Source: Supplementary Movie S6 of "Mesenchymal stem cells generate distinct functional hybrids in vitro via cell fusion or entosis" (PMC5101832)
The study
The authors mix mouse mesenchymal stem cells (MSCs) with mouse embryonic stem cells (ESCs), sort out cells carrying both partners' labels, and study what kinds of combined cell form and what becomes of them.

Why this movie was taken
It is one of several time-lapse recordings following the fate of sorted cells. MSCs express histone H2B-eGFP (green, chromatin of MSC origin) and ESCs express H2B-mRFP (red, chromatin of ESC origin). The cells were sorted after co-culture as eGFP+/mRFP+/E-cadherin-negative; E-cadherin is an ESC surface marker not expressed in MSCs, used here to separate two classes of double-positive cell. No drug or knock-down is mentioned for this movie. Left panel: DIC overlaid with green and red; right panel: the two fluorescence channels alone. Live imaging at 37 °C and 5% CO2, one frame every 13 min, printed clock 00:00 to 09:32 (hh:mm); how clock zero relates to sorting is not stated. Scale not given.

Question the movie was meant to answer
What happens over several hours to the green- and red-labelled partners in an E-cadherin-negative double-positive cell?

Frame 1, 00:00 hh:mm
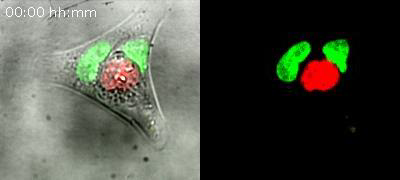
An MSC is carrying ESC-derived chromatin inside its outline, and the question is whether the two partners share one cytoplasm or one cell has swallowed the other. H2B sits in nucleosomes, so H2B-eGFP marks MSC chromatin and H2B-mRFP marks ESC chromatin. In a true fusion, both nuclei would lie in common cytoplasm as a heterokaryon, where each nucleus can take up H2B made by the other; in this study's heterokaryon movie each nucleus carries both labels. In engulfment (phagocytosis or entosis-like entry), the ESC would stay inside a vacuole with its labels separate, and could be digested, persist, divide or escape. Lack of surface E-cadherin fits an ESC hidden inside an MSC, but could also reflect fusion with loss of ESC identity.

At clock zero the host is alive-looking, flat and well spread, with tapering, adherent corners typical of an MSC. Two H2B-eGFP nuclei with interphase texture flank a compact, rounded H2B-mRFP body, and both curve or taper around it, as if it were a stiff object pressing on them. A fine line runs between the two MSC nuclei, so they may belong to two overlapping MSCs rather than one binucleate cell. In DIC the mRFP region is lumpy and refractile, with vesicle-like granules alongside, which favours an internalised whole ESC over a bare second nucleus; its viability cannot be judged yet. Neither label is detectable in the other's nuclei, which argues against a heterokaryon. No vacuole membrane is clearly resolved, and one frame cannot exclude a very recent fusion or an overlying cell.

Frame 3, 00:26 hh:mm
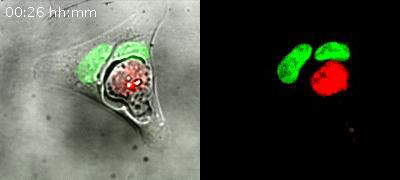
The ESC now shows itself as a separate cell, apparently lodged in a vacuole of the MSC, which argues strongly against a shared cytoplasm. Within the first 13 minutes a sharp boundary appears around the mRFP-labelled body, and by 00:26 a wider gap separates most of it from the host. The boundary also encloses the granular lobe beside the ESC chromatin, so the vesicles I placed alongside it are probably ESC cytoplasm, blebbed or vacuolated.

The mRFP body does not clearly shrink, so the gap probably comes from fluid entering the vacuole, the ESC's cytoplasm pulling inward, or both. Meanwhile the ESC shifts toward the host's tapered corner, and the nearer MSC nucleus changes from a wedge to a flattened crescent capping it, as expected if the compartment presses on a deformable nucleus. H2B-eGFP and H2B-mRFP stay separate, and the host stays spread. An ESC rounding up on top of the MSC could look similar, and digestion is not yet evident.

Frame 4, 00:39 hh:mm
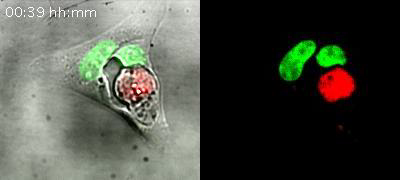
The ESC has rounded up and moved toward the host's lateral edge, leaving behind an open, angular pocket between the two MSC nuclei. Because this pocket keeps its own sharp wall after the ESC withdraws from it, it looks like a fluid-filled vacuole inside the MSC, which weakens the idea of an ESC merely lying on top. The ESC now sits in the far part of the compartment, its granular lobe still wedged toward the tapered corner. Its rounding probably reflects cortical contraction, with fluid filling the vacated space; active crawling or pushing by host actin could also contribute.

The nearer MSC nucleus changes from a broad, flattened cap to a shorter, thicker dome with a shallow notch facing the ESC, as if partly relieved of pressure. The H2B-mRFP body becomes rounder but keeps a similar size and a dark hole, with no fragmentation. Its signal is saturated, so chromatin condensation cannot be judged. The labels still do not mix.

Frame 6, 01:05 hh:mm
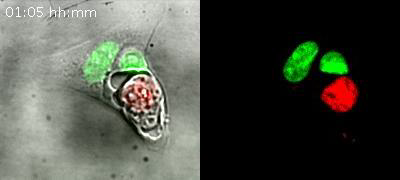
The ESC stays mobile and deformable inside its compartment, and the fluid space around it proves reversible. By 00:52 the open pocket has largely closed and the ESC presses into the nearer MSC nucleus, deepening its notch; by 01:05 a smooth-walled, rounded pocket has reopened and the ESC has moved away from that nucleus, toward the host's tapered corner. Such collapse and refilling suggests fluid shifting around a contracting or blebbing ESC, rather than the steady swelling I proposed earlier, though squeezing by the host cortex could do the same. A large ESC bleb could also resemble the pocket.

The granular lobe stretches into the corner and develops clear, vesicle-like spaces, probably blebs or vacuoles. The nearer MSC nucleus loses its notch and becomes flat-faced, brightest along that face, perhaps because it is tilted or thicker there. The H2B-mRFP body becomes angular without fragmenting. H2B-eGFP and H2B-mRFP remain separate, so fusion gains no support; neither digestion nor escape is established.

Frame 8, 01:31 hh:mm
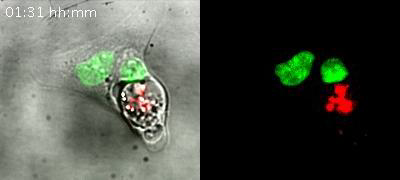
The ESC is probably entering mitosis inside its host, while both MSC nuclei stay in interphase. At 01:18 the H2B-mRFP nucleus is still near full size but cleft and ragged-edged, as in prophase condensation. By 01:31 its smooth nuclear outline is lost and the chromatin covers about a quarter less area, gathered into one cluster of thick, connected arms, as in prometaphase after the nuclear envelope breaks down. Collapse within about 13 minutes could also be apoptotic condensation, so the reading is not yet certain. But the chromatin stays in one connected cluster rather than separating into smooth balls, and in this study's recording of an internalised ESC dying the H2B-mRFP nucleus instead smooths into an even, fading disc.

The pocket largely closes by 01:18 as the ESC body becomes a broad oval beside the nearer MSC nucleus, as expected if it is beginning to round for division. A separate, vesicle-like bleb remains in the host's corner.

Nuclei sharing one cytoplasm would usually respond together to mitotic signals, so the intact H2B-eGFP nuclei further weaken fusion. The MSC stays spread, its farther nucleus only becoming indented.

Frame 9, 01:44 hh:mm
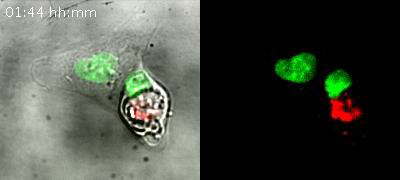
The nearer MSC nucleus now pulls in with the ESC, and the two are enclosed by one rounded, high-contrast outline, while the farther nucleus stays in flat cytoplasm. This strengthens the case for two MSCs, which the fine border arcing between the nuclei in the earlier frames already suggested: one rounds up with the ESC inside or tightly attached, the other is spread beside or beneath it. A thin strand, probably a retraction fibre, tapers from the compact unit, as expected if its cortex is contracting and losing adhesion; rounding of a mitotic ESC could contribute. The flat MSC meanwhile shows a rounded, lamella-like margin on its far side, perhaps the start of migration away. Contraction of a single binucleate cell remains possible.

The ESC chromatin rearranges into a bent, lobed mass with short projections, still in one connected piece, as in prometaphase while chromosomes are being pulled toward a spindle midplane. No metaphase plate has formed, so a dying nucleus remains a weaker alternative. The nearer nucleus extends a blunt lobe toward it, probably squeezed, but H2B-eGFP and H2B-mRFP abut without mixing. Because that nucleus shares the ESC's outline, fusion there needs re-testing.

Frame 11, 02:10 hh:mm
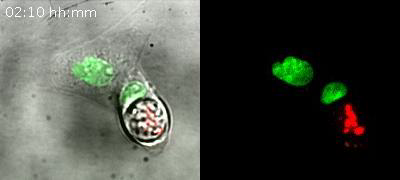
The ESC is assembling its chromosomes for division, imperfectly, inside a sealed, rounded body. At 01:57 the H2B-mRFP chromatin forms an irregular bar lying across the long axis of the ESC, as in a metaphase plate, with a smooth ball detached to one side that is probably a clump of unaligned chromosomes. By 02:10 it is a narrower, lumpy band turned toward that long axis, with uneven lobes at one end, as if the spindle had rotated or some chromosomes still lay off the plate. Two matched sets have not yet separated, and fragmentation of a dying nucleus is not fully excluded. The ESC's bleb is drawn in and its body becomes a sphere packed with refractile granules, which fits mitotic rounding.

The sphere's sharp border now leaves the nearer MSC nucleus outside it as a smooth cap, with a gap between H2B-eGFP and H2B-mRFP. The shared outline at 01:44 was therefore probably host cytoplasm wrapping an intact ESC compartment, not fusion. That MSC nucleus is compact but unfragmented.

The flat MSC's rounded far margin has faded or retracted, so my suggestion of migration away is unsupported. Fibrous cytoplasm still links the two MSC regions; two MSCs are likelier, but one binucleate host remains possible.

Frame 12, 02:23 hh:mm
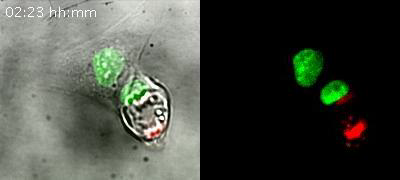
The ESC is dividing inside its host: its chromatin has moved into two roughly parallel, bar-like H2B-mRFP masses at opposite ends of its body, as in anaphase. About 50 to 65 minutes have passed since condensation began, which suits a mammalian mitosis, and the separation of one mass into two opposed bars is hard to explain by fragments drifting in a dying cell.

Between the masses the ESC's granules have thinned out, leaving a clear zone probably occupied by the spindle, but no cleavage furrow is visible. The mass against the nearer MSC nucleus is much dimmer, either because it lies out of focus or because it received less chromatin. Faint mRFP specks on the inner side of the brighter mass could be lagging chromosomes, which would fit the unaligned clump seen at 01:57; the faint specks beyond it, toward the host's corner, are an old granule that shines in both channels and is not chromatin.

Both MSC nuclei stay in interphase. Since mitotic cytoplasm usually forces neighbouring nuclei to condense, this further supports separate cytoplasms. The farther nucleus has lost its side lobe and reoriented, showing normal deformability.

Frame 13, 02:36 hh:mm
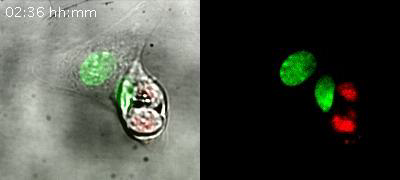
The ESC has divided inside its host: within 13 minutes its single body has become two rounded daughters, each holding H2B-mRFP chromatin, separated by a sharp, probably fluid-filled cleft. Cytokinesis therefore followed the anaphase separation, although a thin midbody bridge could remain unseen. Both chromatin masses are broader and softer-edged, probably as they decondense and nuclei re-form. The formerly dim mass is now much clearer, so poor focus probably explains part of its earlier faintness. A small lobe beside the brighter mass could be missegregated chromatin, as might follow from chromosomes that failed to align.

One outer boundary still surrounds both daughters, as expected if they share a vacuole. In other cell-in-cell systems a minority of internalised cells divide like this, about 9% in one cell line and under 1% in another (PMC10907354). The nearer MSC nucleus has moved from capping the ESC to its side and narrowed into a spindle, probably squeezed between the daughters and the host cortex. It remains in interphase, and neither daughter shows H2B-eGFP, so this division did not mix the two genomes.

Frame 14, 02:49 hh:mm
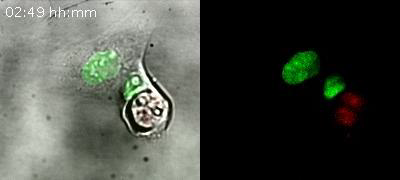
The two ESC daughters have been pressed back together into one compact, near-spherical body inside the host. The cleft between them is gone and no membrane is resolved across the body. Because two separate bodies were clear at 02:36, overlap in depth of two tightly apposed daughters is the simpler reading, but a furrow that regressed, leaving a binucleate ESC, cannot be excluded.

The H2B-mRFP masses remain two, now closer, rounder, diffuse and of similar brightness, as expected of nuclei decondensing after mitosis. Their signal falls by about two thirds while H2B-eGFP in the farther nucleus falls by about a fifth. Decondensation spreads the same histones over a larger, thicker nucleus, and a shift out of the focal plane would dim them further; a loss this quick, with both masses intact, is not good evidence of degradation. Clear vesicle-like spaces have appeared in the body.

A wide crescent-shaped gap again separates the ESC body from the host's rim, supporting a fluid-filled vacuole. The nearer MSC nucleus is no longer stretched along the side; it has shortened into a compact cap above the body, probably relieved of lateral squeezing. The labels still do not mix.

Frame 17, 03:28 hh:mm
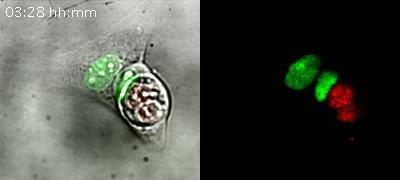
The MSC is spreading again around the ESC pair, much as an adherent cell recovers after contraction. By 03:02 a thin lamella extends beyond the vacuole and a taut edge sweeps from the farther nucleus's side to this corner; granular cytoplasm then fills the corner. The two MSC regions lie close together again, but a sharp arc beside the nearer nucleus looks like a border between two MSCs.

The ESC body enlarges into an oval and nearly fills its compartment, narrowing the fluid gap. The nearer MSC nucleus bends into a concave crescent against it, probably under renewed pressure.

The two H2B-mRFP masses persist and brighten again, to more than twice the total signal at 02:49, so that dimming was mostly focus. Their broad, mottled chromatin fits interphase nuclei re-forming, but unequally sized. A rounded border around the smaller one hints at two daughters, though a binucleate ESC remains possible. A faint speck in the host's corner has been there since the first frame and shines in both channels, so it is probably an autofluorescent granule, such as a lysosome, rather than a shed piece of ESC. The labels stay separate.

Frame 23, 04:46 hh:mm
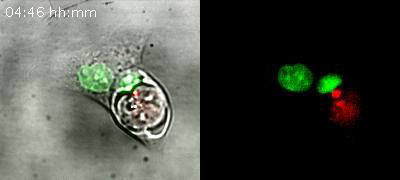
Compact, bright mRFP balls appear beside the re-forming ESC nuclei, a sign that some chromatin was packaged separately after the imperfect mitosis or that part of the ESC material is dying. The two H2B-mRFP masses persist at 03:41. By 03:54 one has dimmed and a third, smaller mass appears; by 04:33 several compact, bright balls lie beside a diffuse mass, and about two remain in view at 04:46, next to a broad diffuse patch. Micronuclei from missegregated chromosomes fit the unaligned clump and small lobe seen during division; pyknosis of one daughter, or of a small fragment, would look similar. Total mRFP signal does not fall across this interval, and one diffuse nucleus is always in view, so general breakdown or digestion is not shown; changing counts partly reflect movement through focus.

The ESC compartment lengthens by 04:20 and rounds again by 04:46, reopening a fluid gap. The nearer MSC nucleus follows, flattening along its side, then shortening into a cap, as expected of passive squeezing. One mRFP ball touches this nucleus, but the labels stay distinct. Both MSC nuclei remain unfragmented. Small dark vesicles begin to dot the flat MSC's cytoplasm from about 04:20.

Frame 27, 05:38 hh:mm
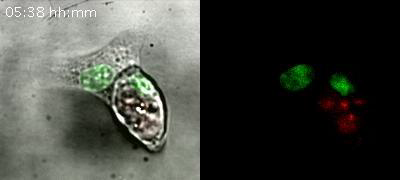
The ESC chromatin is spread out in several units across its compartment, but the movie does not show the nuclei being dismantled. Until 05:25 one large, diffuse H2B-mRFP mass persists while compact balls shift beside it, from two at 04:59 to about three at 05:12. By 05:38 a smaller diffuse mass and at least three separate pieces lie across the body. The second daughter's nucleus and a few micronuclei, brought side by side as the compartment lengthens, would give this pattern; fragmentation of one nucleus remains possible. The 05:38 view is also out of focus, with H2B-eGFP dimmer and its nuclei blurred, so the fainter mRFP says nothing about digestion.

The fluid gap closes by 05:12 and the ESC material spreads into the host's tapered corner, where a small vesicle, probably a bleb or vacuole, had appeared.

By 05:38 a sharp, continuous outline encloses the ESC and the nearer MSC nucleus together, while the farther nucleus lies in flat, concave-edged cytoplasm dotted with more vesicles. This supports two MSCs: one contracted around the ESC, the other spread beside it. The labels remain distinct, and neither MSC nucleus fragments.

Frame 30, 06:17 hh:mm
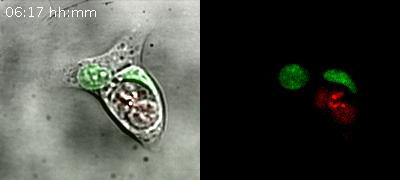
The ESC material stays trapped but tests its confinement: at 06:04 a large, clear, two-lobed bulge balloons from the host's concave flank, and by 06:17 it is gone. It carries no detectable H2B-mRFP, so it is probably a pressure-driven bleb of the host or ESC, or an abortive escape, rather than released chromatin.

Before this, the ESC body rounds into a sharply bordered sphere at 05:51. By 06:17 it resolves into two rounded, apposed bodies, each containing diffuse H2B-mRFP, with brighter pieces near their junction. This favours two daughters that had overlapped, each with its own nucleus, over a binucleate ESC. The compact pieces could be micronuclei or fragments, and neither daughter's viability is established.

The nearer MSC nucleus moulds from a cap into a thin crescent around them, fitting enclosure in host cytoplasm. Granular cytoplasm lies close against the ESC-containing cell again, so whether the MSC regions are one cell or two is not settled by this view; the labels stay separate.

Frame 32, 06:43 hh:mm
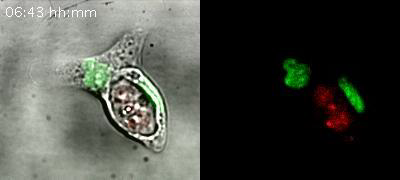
The MSC holds the ESC pair like a cell with a large, full vacuole: a continuous cytoplasmic rim now surrounds the oval ESC compartment, with granules in the tapered corner and a dark gap inside part of the wall. The nearer MSC nucleus lies in this rim. By 06:30 it has slid from capping the pair to its outer flank and straightened into a rod, which it remains at 06:43. Such a crescent-like nucleus pushed aside is typical of hosts in known cell-in-cell structures (PMC7563411), and supports engulfment over fusion.

Two diffuse H2B-mRFP masses persist toward opposite ends of the compartment, while a few compact pieces change position between and beside them. The ESC chromatin is therefore not being steadily lost, though its viability is unclear. The faint speck in the corner, outside the main compartment, is the same long-standing granule that shines in both channels, so it is not evidence of shed ESC material.

The farther MSC nucleus turns from round to deeply lobed on the side away from the ESC, so cytoskeletal tension is likelier than ESC pressure. The labels stay separate.

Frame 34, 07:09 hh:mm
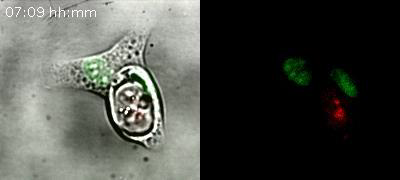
The ESC pair is pulling in as one compact unit inside the MSC-derived rim, and its two-body structure survives. At 06:56 two rounded lobes sit end to end in a long oval; by 07:09 the oval is shorter and a fluid gap surrounds most of it, so fluid probably refilled the vacuole as the ESCs or host cortex contracted. The tapered corner shortens too, favouring host contraction.

The two diffuse H2B-mRFP masses persist at 06:56, but by 07:09 only a compact bright piece stands out against a faint haze. Chromatin condensation or loss would fit a dying daughter, but H2B-eGFP dims as well, so defocus could explain much of this.

The nearer MSC nucleus slides along the rim away from the corner and broadens slightly, probably as pressure eases. The farther nucleus loses its deep lobes, rounding and then becoming oval, so that deformation was reversible. Its vesicle-rich cytoplasm stays spread, meeting the contracted unit at a sharp border; this again suggests two MSCs, without proving it. The labels remain separate.

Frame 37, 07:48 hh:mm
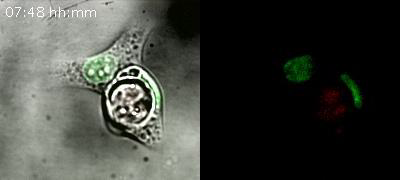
The ESC pair has rounded into one tight, sharply bordered sphere, while its host compartment holds around it. The end-to-end oval shortens progressively, and by 07:48 no border between daughters is visible, so they are probably pressed together or overlapping, as after 02:36. The fluid gap widens mainly at the end away from the tapered corner, and that corner fills with granular, vesicle-rich host cytoplasm, suggesting local respreading.

Two diffuse H2B-mRFP masses reappear, so the single bright piece at 07:09 did not mean a daughter's chromatin was lost. The compact piece fades by 07:35 and mRFP is very weak. H2B-eGFP in the farther nucleus has itself lost about 70% of its starting brightness, so bleaching contributes, and a focal plane that misses the ESC probably explains the rest, as at 02:49; degradation is not needed.

The nearer MSC nucleus stays broad until 07:35, then becomes a thin crescent within 13 minutes, probably squeezed or rotated edge-on in the rim as the ESC body rounds. Clear vacuoles enlarge in that rim, possibly endocytic or lysosomal. Both MSC nuclei remain in interphase, and the labels stay separate.

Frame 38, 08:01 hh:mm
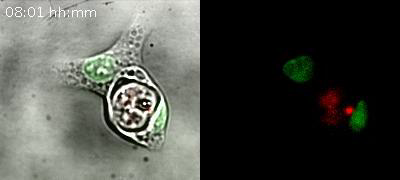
The host's nearer nucleus slides along the vacuole rim toward the tapered corner and thickens from a thin crescent into a wedge within 13 minutes, travelling about two thirds of the ESC nucleus's original diameter. It probably settles where the rim leaves more room, with rotation contributing. Such quick recovery shows that its thinning was reversible deformation, not damage.

The ESC pair stays a tight, granular sphere with no clear border between daughters. Its two diffuse H2B-mRFP masses persist and brighten several-fold, and a compact bright ball reappears at the sphere's edge facing the nearer MSC nucleus. This confirms that the weak signal at 07:48 was mostly loss of focus. The ball could be a micronucleus or a pyknotic fragment; it lies beside the H2B-eGFP nucleus without mixing.

The fluid gap remains, becoming angular beside that nucleus, as if the rim were pulled taut. Clear vacuoles rearrange in the rim and stand out in the flat MSC's narrowing process, consistent with active endocytic traffic or stress, but their contents are unknown.

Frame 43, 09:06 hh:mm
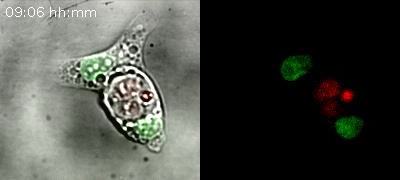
The ESC material stays divided into separate units inside the host, rather than fusing or steadily disappearing. As the ESC sphere relaxes into an oval, the fluid gap narrows by 08:40 and the body becomes lobed, with deep borders meeting near its centre. By 08:53 two diffuse H2B-mRFP masses occupy two rounded lobes, probably the daughters, while the compact bright mass lies in a smaller, refractile lobe of its own. I had called that mass a micronucleus or pyknotic fragment; its own border now favours an apoptotic-body-like piece, although a small third cell is possible. It fades and returns, as movement through focus would produce.

The nearer MSC nucleus slides into the tapered corner by 08:14 and rounds into a broad interphase oval, so compression left no obvious damage. Vacuoles enlarge in the flat MSC region, and one settles beside the farther nucleus, which is notched by 09:06. This suggests host stress or endocytic activity, but no digestion of the ESCs is shown.

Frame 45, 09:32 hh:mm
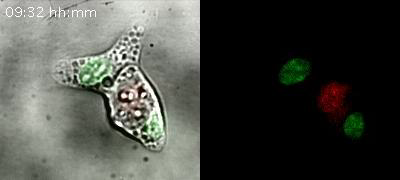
The ESC material swells or relaxes to fill its compartment again, closing the fluid gap by 09:19, while the enclosing host cell lengthens into a spindle. By 09:32 the two H2B-mRFP masses form one broad, ragged, diffuse patch and the compact bright mass is no longer distinct. The daughters may overlap, or their nuclei may be breaking down; movement through focus could also hide the compact piece. The separate units I stressed at 09:06 are therefore no longer resolved, and the ESCs' viability remains open.

The nearer MSC nucleus narrows along the host's flank, and the farther one loses its notch. Many clear vacuoles now crowd the thinning process of the flat MSC, suggesting stress or endocytic loading. A sharp border separates this region from the pointed end of the ESC-containing cell, favouring two adjoining MSCs over one binucleate host.

At the end of the recording, H2B-eGFP and H2B-mRFP remain in separate nuclei despite the ESC's apparent division. This supports cell-in-cell enclosure over fusion, with neither complete digestion nor escape shown.

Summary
An MSC enclosed an ESC, the ESC divided inside it, and the two partners kept separate chromatin for 9.5 hours. At 00:00 the rounded H2B-mRFP body lay pressed between two H2B-eGFP nuclei; by 00:26 a boundary and gap separated it from its host, as expected of a vacuole. The gap repeatedly closed and reopened, probably as the ESC contracted and fluid or host tension shifted. The ESC chromatin became ragged (01:18), condensed (01:31), formed an irregular bar with an unaligned clump (01:57), and separated into two opposed masses (02:23) in two rounded bodies (02:36). The daughters then pressed together inside one compartment, sometimes without a visible border, and resolved again as two bodies at 06:17. From 03:54 compact mRFP pieces appeared beside the diffuse nuclei, probably micronuclei or fragments. A large bleb without chromatin ballooned from the host at 06:04 and was gone 13 minutes later. The neighbouring MSC nucleus slid and deformed around the compartment, while both MSC nuclei stayed in interphase. Vesicles appeared in the flat MSC's cytoplasm from about 04:20 and crowded it as clear vacuoles by the end.

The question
The movie answers this for one cell: the ESC stays a separate cell inside a compartment of the MSC and divides there. The walled, gap-surrounded compartment (00:26, 02:49, 06:43), the MSC nucleus pushed into its rim, and mitosis of the ESC while the MSC nuclei stayed in interphase (01:31 to 02:36) all argue against a shared cytoplasm. So do the labels: in this study's heterokaryon movie each nucleus visibly carries both histones, whereas here each nucleus kept one label from 00:00 through 09:32. The fate of the daughters after division is unresolved. Two diffuse masses persisted to 09:06, then one ragged patch was seen. Between 03:28 and 09:32 total mRFP fell by about 40%, but H2B-eGFP fell by about 60%, so bleaching and focus explain the weaker signal and digestion is not shown. Nor did the ESC nuclei smooth into the even, fading disc seen in this study's recording of an internalised ESC dying. No escape was seen. The border arcing between the MSC nuclei in the first frames, and the separate outlines at 01:44, 05:38 and 09:32, favour two adjoining MSCs over one binucleate host, without proving it.

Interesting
First, the enclosed ESC divided, but apparently not cleanly: an unaligned clump before anaphase was followed by compact pieces. I am confident of the division, less of its infidelity; confinement may disturb chromosome alignment, or this ESC may have been faulty already. Confocal stacks with tubulin and membrane labels, a caspase reporter, and free ESCs filmed under the same light would separate these.

Second, the adjacent MSC nucleus repeatedly changed between cap, crescent, rod and oval (for example 03:28, 06:43, 08:01) and did not fragment. The deformation is certain; that the ESC compartment causes it mechanically is likely. Lamin A/C depletion, myosin inhibition and DNA-damage reporters could test its cause and cost.

Third, clear vacuoles came to crowd the flat MSC's cytoplasm, mainly in the cell that does not appear to hold the ESC. They could reflect endocytic loading, stress or imaging damage; I am sure they appeared, not why. Dextran uptake, LAMP1 and LC3 markers, and MSCs imaged without ESCs would distinguish these, while LAMP1 and LC3 around the ESC would test whether the host is starting to digest it.

